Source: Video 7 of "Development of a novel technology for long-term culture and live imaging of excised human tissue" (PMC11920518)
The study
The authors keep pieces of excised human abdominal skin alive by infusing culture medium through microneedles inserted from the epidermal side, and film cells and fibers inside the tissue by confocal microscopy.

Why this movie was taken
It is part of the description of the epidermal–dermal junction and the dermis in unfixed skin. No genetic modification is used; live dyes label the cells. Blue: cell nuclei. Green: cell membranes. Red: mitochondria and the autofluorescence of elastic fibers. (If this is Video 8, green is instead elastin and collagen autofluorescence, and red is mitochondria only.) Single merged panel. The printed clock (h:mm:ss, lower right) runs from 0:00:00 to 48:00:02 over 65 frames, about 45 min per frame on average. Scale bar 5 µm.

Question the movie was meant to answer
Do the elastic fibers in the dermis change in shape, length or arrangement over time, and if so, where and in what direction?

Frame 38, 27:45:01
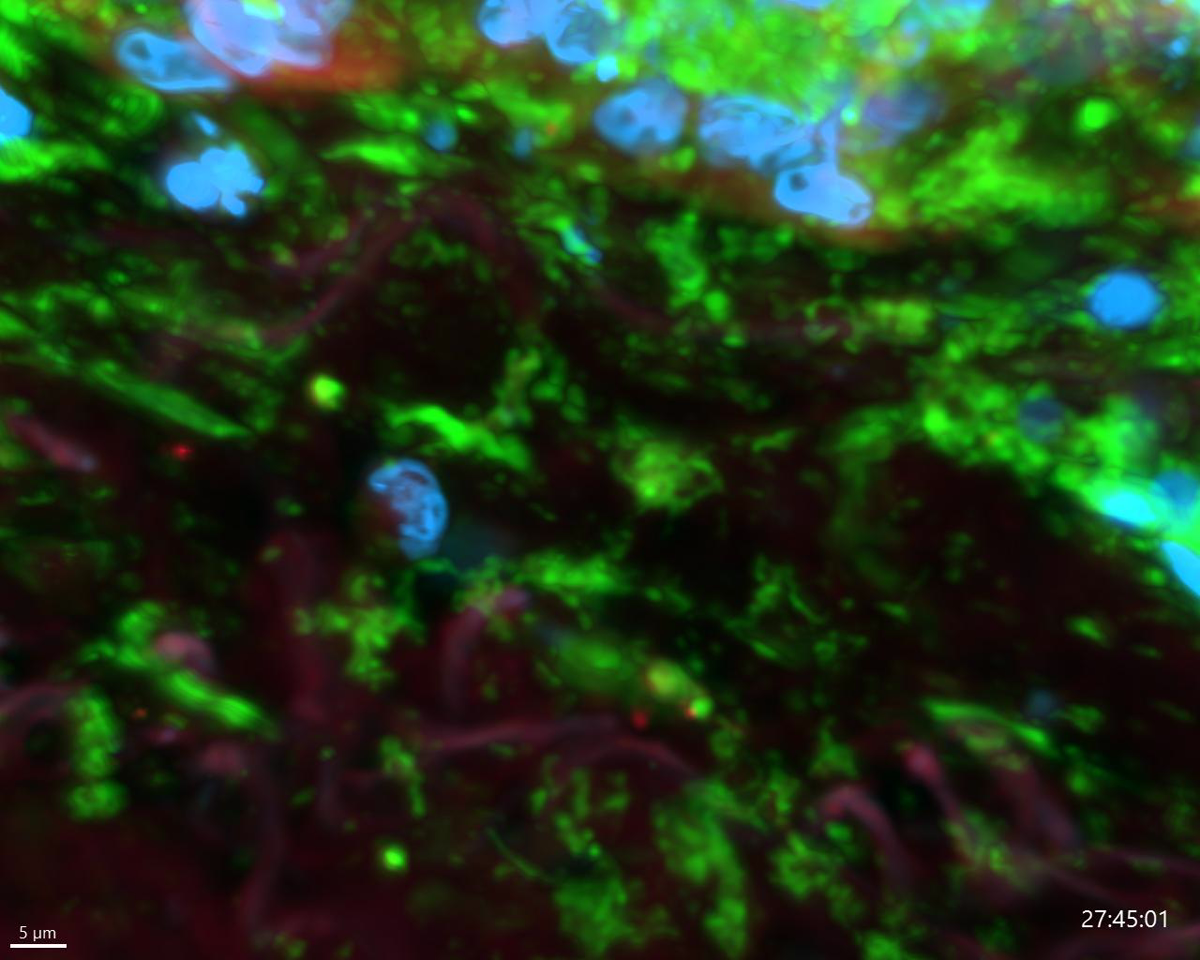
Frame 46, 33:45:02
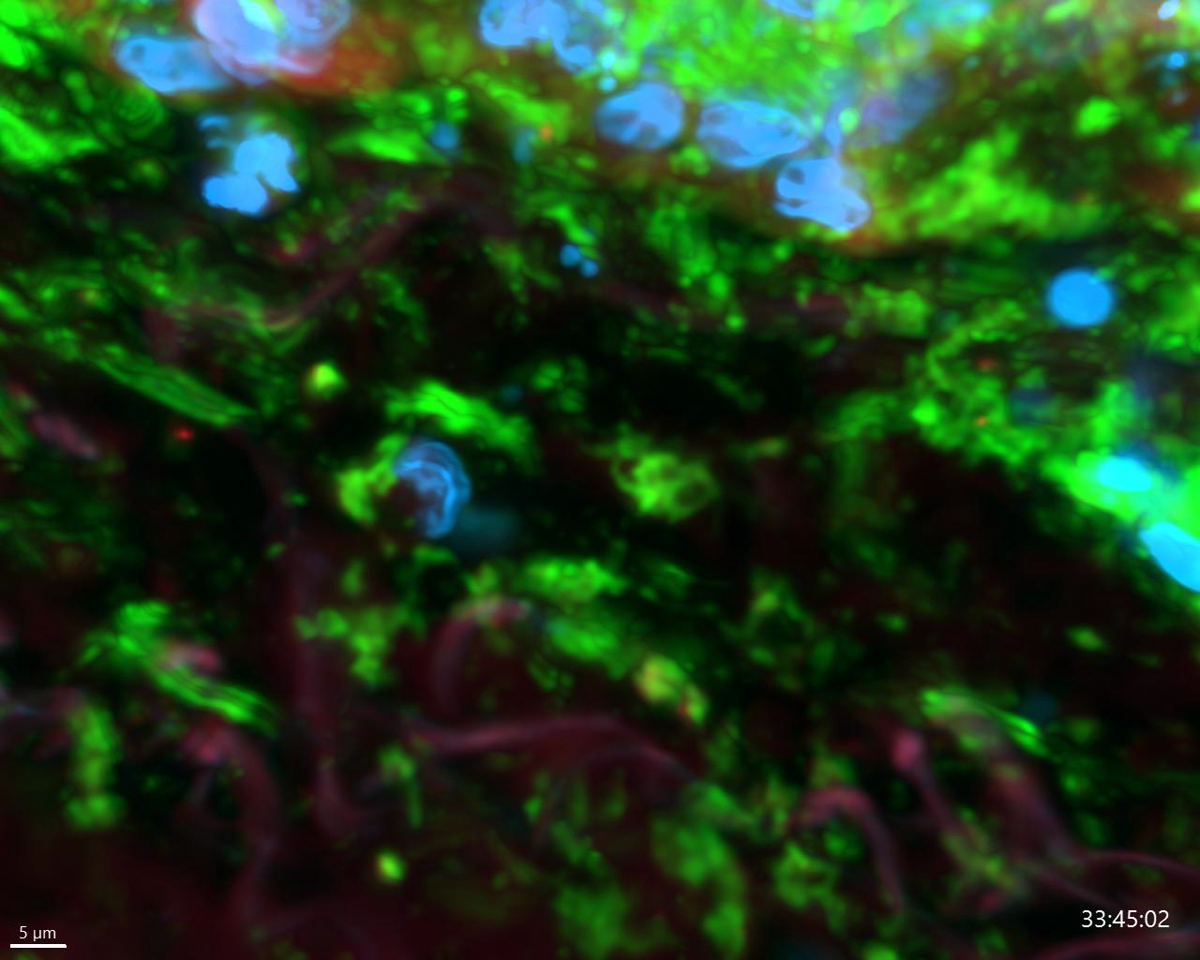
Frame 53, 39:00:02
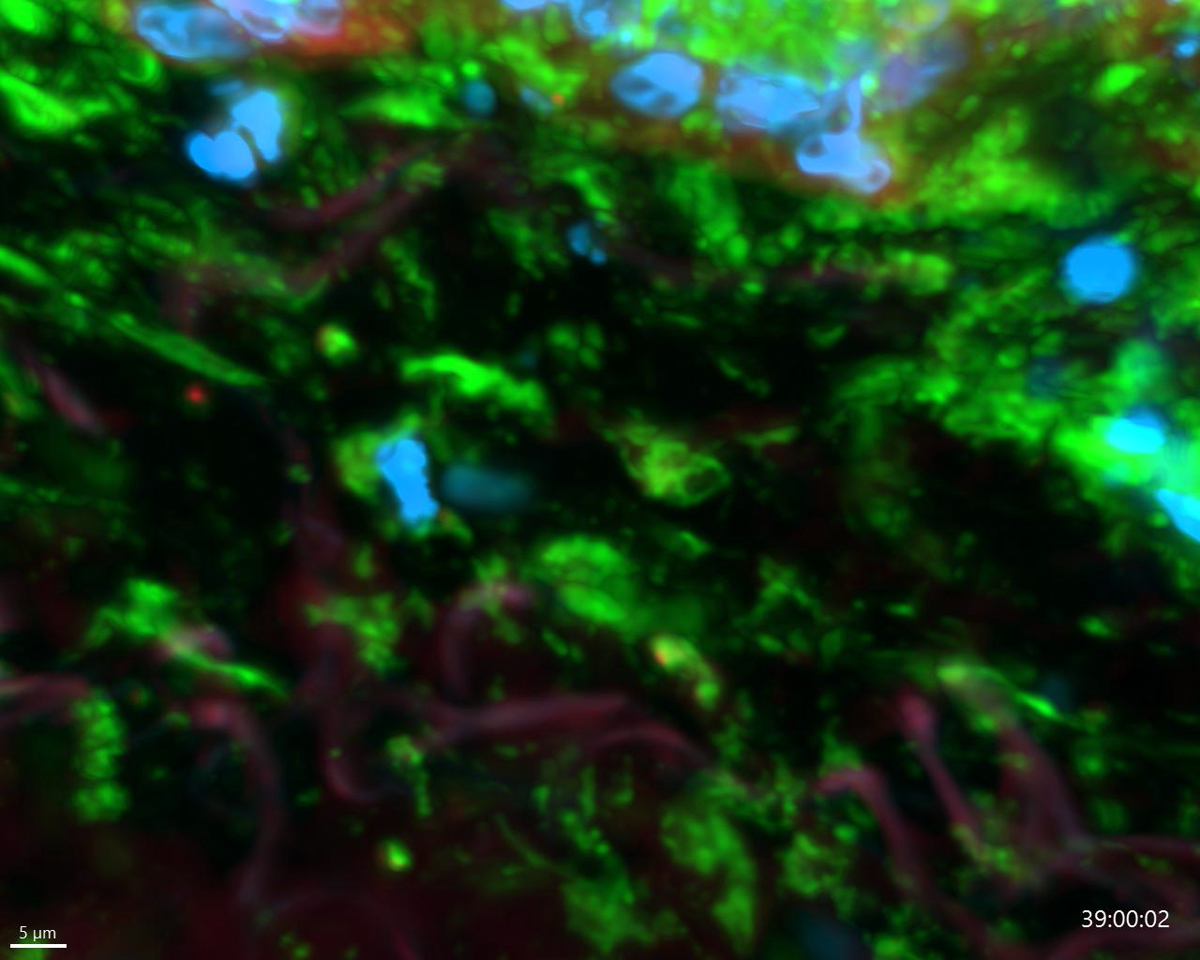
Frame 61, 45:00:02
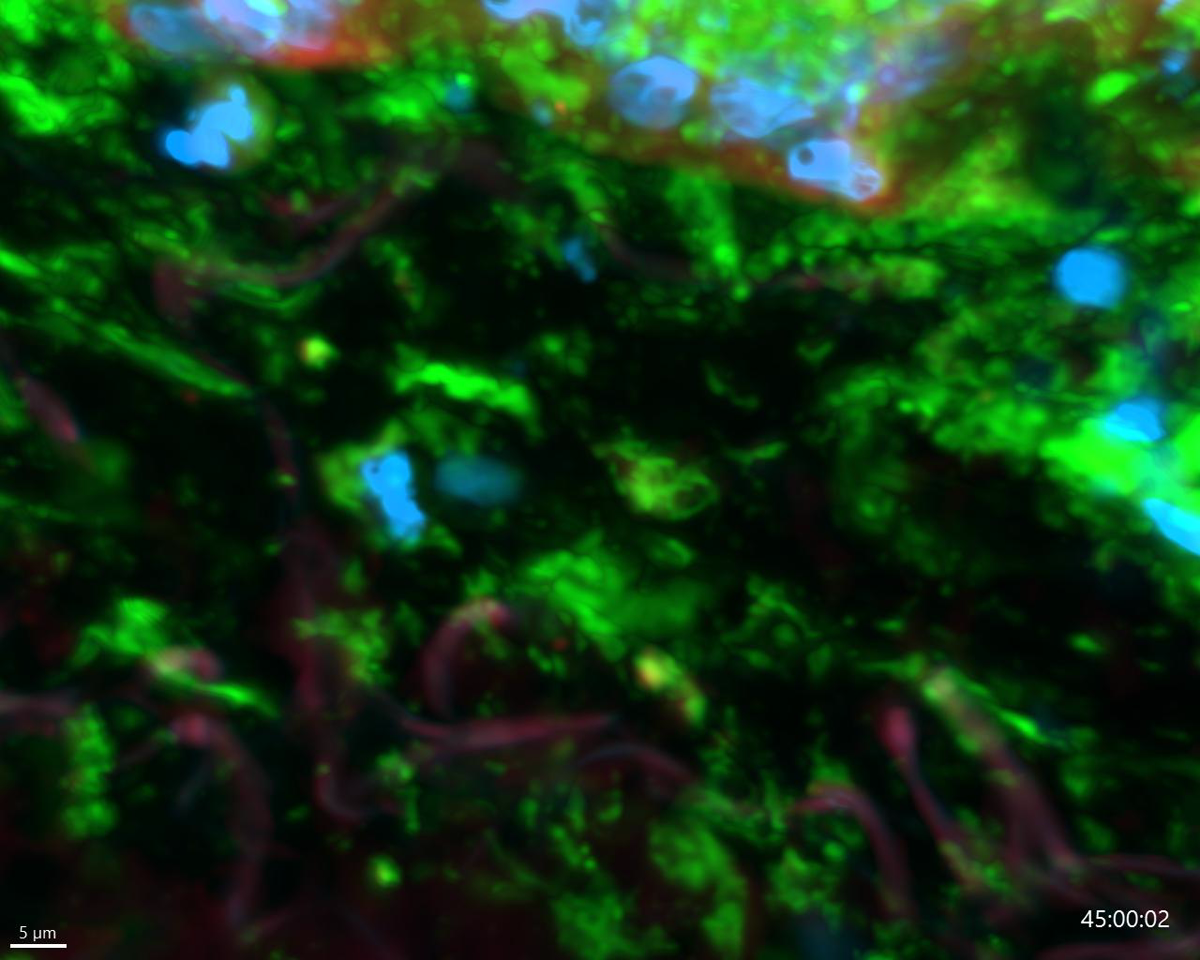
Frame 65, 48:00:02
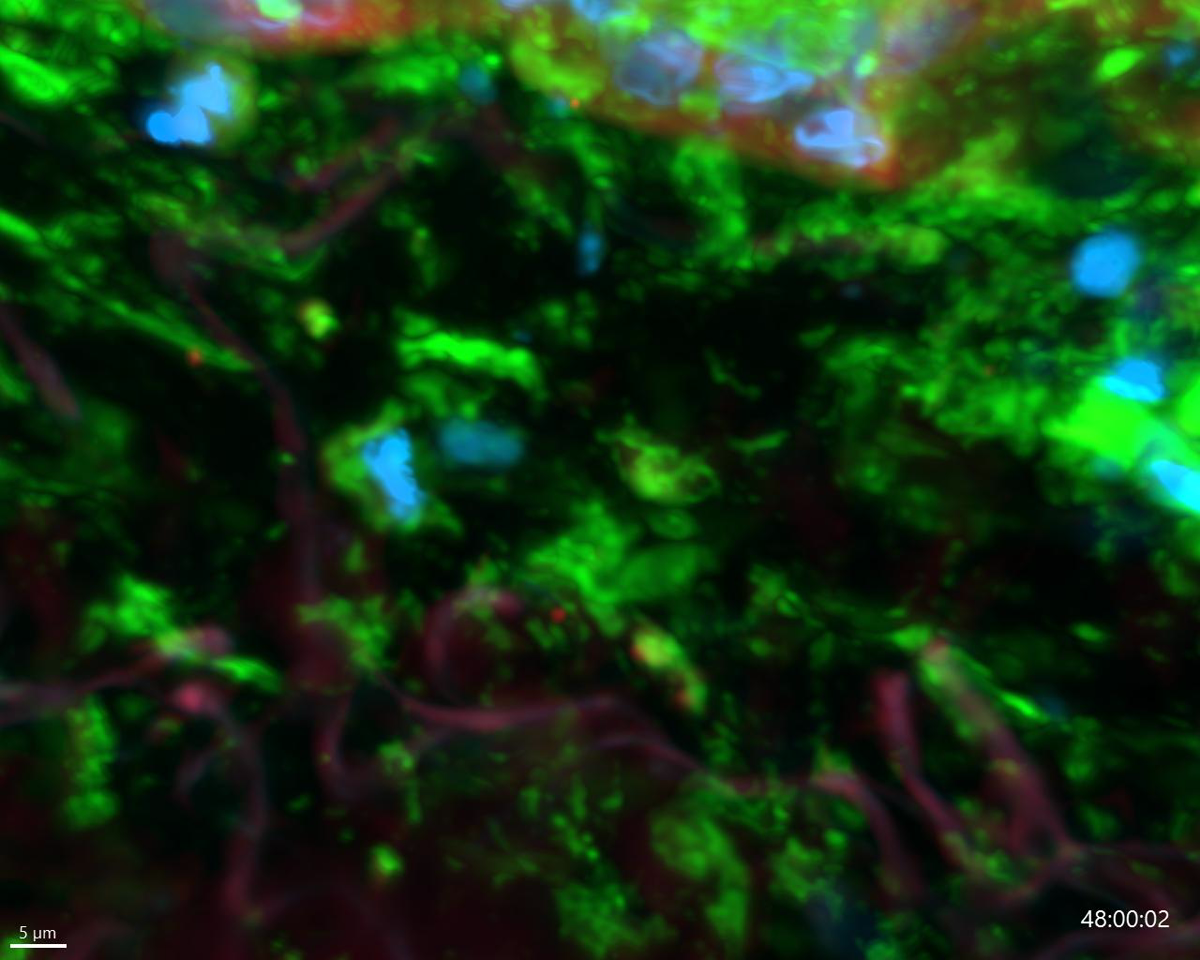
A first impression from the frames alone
A second, blurred nucleus comes to lie against the deep cell before its nucleus condenses. Seen: a faint diffuse nuclear-dye patch appears next to the horseshoe nucleus from about 25:30 and 27:00, is clearer by 30:00-35:15, and becomes a distinct oval body beside the dense nucleus by 38:15-40:30, persisting to 48:00. The earlier notes do not explain it. Inference: the condensing cell may not be alone; a neighbour above or below the plane could contact, engulf or kill it, or the two could be a stable macrophage-stromal pair. It also raises the alternative that the 36:00 change is one cell displacing another in the plane rather than one nucleus condensing.

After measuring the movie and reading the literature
A hidden neighbouring nucleus slowly comes into view
In one spot of living human skin, a second cell nucleus gradually becomes visible beside a roaming immune-like cell before that cell's nucleus turns dense, but it is most likely being revealed by a slow shift of the imaged plane, and contact, engulfment or killing is not shown.

What cannot be tested comes first. There is no depth information, no identity marker and only one event, so true contact, engulfment and killing cannot be judged from this movie.

Deep in the dermis, a mobile cell with a horseshoe-shaped nucleus travels upward, and between 34:30 and 36:00 its nucleus turns dense and dumbbell-shaped. The first reader saw a faint second nucleus beside it beforehand.

That second nucleus is real. It emerges around 24 h and brightens to the last frame, from about 14 grey levels at frame 32 to 89 at frame 65, while dermal blue background falls. It is a blurred oval of about 7.4 x 3.8 µm. It is not a ghost of its neighbour: when the horseshoe nucleus shifts about 3 µm on condensing, the oval moves under 0.5 µm, by 4 of 4 tissue landmarks, and a gap of 1.7-2.9 µm is present in 15 of 17 later frames. Nor is the condensation one cell swapping for another, since both remain visible.

Whether the oval "comes to lie" against the cell is doubtful. By the two landmarks above and to the upper left it stays within about 1 µm; by the two below and to the right it drifts 6-7 µm upward. The tissue is deforming, and a four-landmark fit leaves up to 2.4 µm of its own movement, mostly near the end. Most of the relative motion around condensation belongs to the horseshoe nucleus.

The likeliest reason for its appearance is a slow change of the imaged plane (about 70%). Independent bodies in the right margin behave accordingly over the same hours: one round body fades and blurs, a small one appears, and another faint blob emerges at the end. Two others show no clear change, and the oval sharpens little while it brightens, so axial movement, slow drift of the cell or dye uptake remain open. Emerging fibres were not counted as support, because the authors read the same sight as growth.

In projection the two nuclei have no resolvable gap in 11 of 11 frames, over 7.5 h, before condensation. This is compatible with touch and equally with two cells at different depths. The dense nucleus ends beside, not inside, its neighbour.

The source paper uses this movie for fibre elongation; none of its four figures shows this pair, and the supplement holds only legends. Five other movies show no comparable pair but are not a fair test. The nearest opened independent paper, on mouse dermal macrophages, does not describe it in the passages read.

The result is modest: in this movie, appearing is not the same as arriving.

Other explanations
1. Axial movement or rotation of the second cell: about 12%. Indistinguishable without z-data.
2. Lateral movement of the second cell into contact: about 8%. For: upward drift on 2 of 4 landmarks and 2.4 µm residual at the end. Against: about 1 µm on the other 2 of 4; the leftover motion is largest after condensation, in frames 61-65.
3. Stationary nucleus brightening mainly by dye uptake: about 7%. For: little sharpening. Against: green rises with blue, and other bodies enter and leave view.
4. Out-of-focus light or extension of the same nucleus: about 1%. Against: stays when the nucleus moves, 4 of 4 landmarks; dark gap in 15 of 17 later frames.
5. One cell replaces another at 36:00: about 2%. Against: both are visible in every frame 44-55 that was displayed, and the bright object continues the horseshoe's track.
Overlay on any of these: contact, engulfment or killing by the neighbour, below 5%, cannot tell. Overlap precedes condensation, but only in projection and n = 1; the dense nucleus ends 1.7-2.9 µm away and not inside the neighbour.

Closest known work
Nearest opened: PMC11920518 (source): same movie, reports fibre elongation and, elsewhere, dermal cell migration; not this pair, nor the condensation.
PMC12675291 (passages opened): intravital imaging of mouse dermal macrophages; same broad class of cell (identity here is assumed), loss and positional stability over weeks; no stromal nucleus beside a dying cell reported in the passages read.
PMC5358112 (opened, a check, word search returned nothing; abstract only used): fixed-z culture for time-lapse.
Abstract only: PMC5943362 (focus holding in long time-lapse); PMC7612538 (live tracking of apoptosis and efferocytosis in Drosophila).
Left as new: only the single unreported description of two overlapping nuclei before one condenses; no mechanism. Six searches found no match, which is weak evidence of absence.

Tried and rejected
Claim that the patch is strictly fixed in the tissue: narrowed, because only 2 of 4 landmarks support it and a four-landmark fit leaves up to 2.4 µm. Claim that the horseshoe nucleus approached from 10.8 µm: not kept, because the patch was invisible then and the reference point is extrapolated; from frame 34 to 46 the offset on the upper landmark falls only from 5.9 to 3.0 µm. Fibre emergence as a focus control: dropped as circular with the paper's claim. Automatic blob matching of early and late averages was imperfectly aligned and paired some wrong objects (the 0 to 98 blob at 590,284 and the 3 to 249 blob at 1096,299 are displaced objects), so controls were confirmed by eye in a check. Automatic following of the elongated nucleus in a check jumped to the epidermis. Early patch outlines before frame 38 often caught fibres or the neighbour's halo. The lower-field trace lost the patch at frames 64-65. Scripts in checks failed and were rerun.

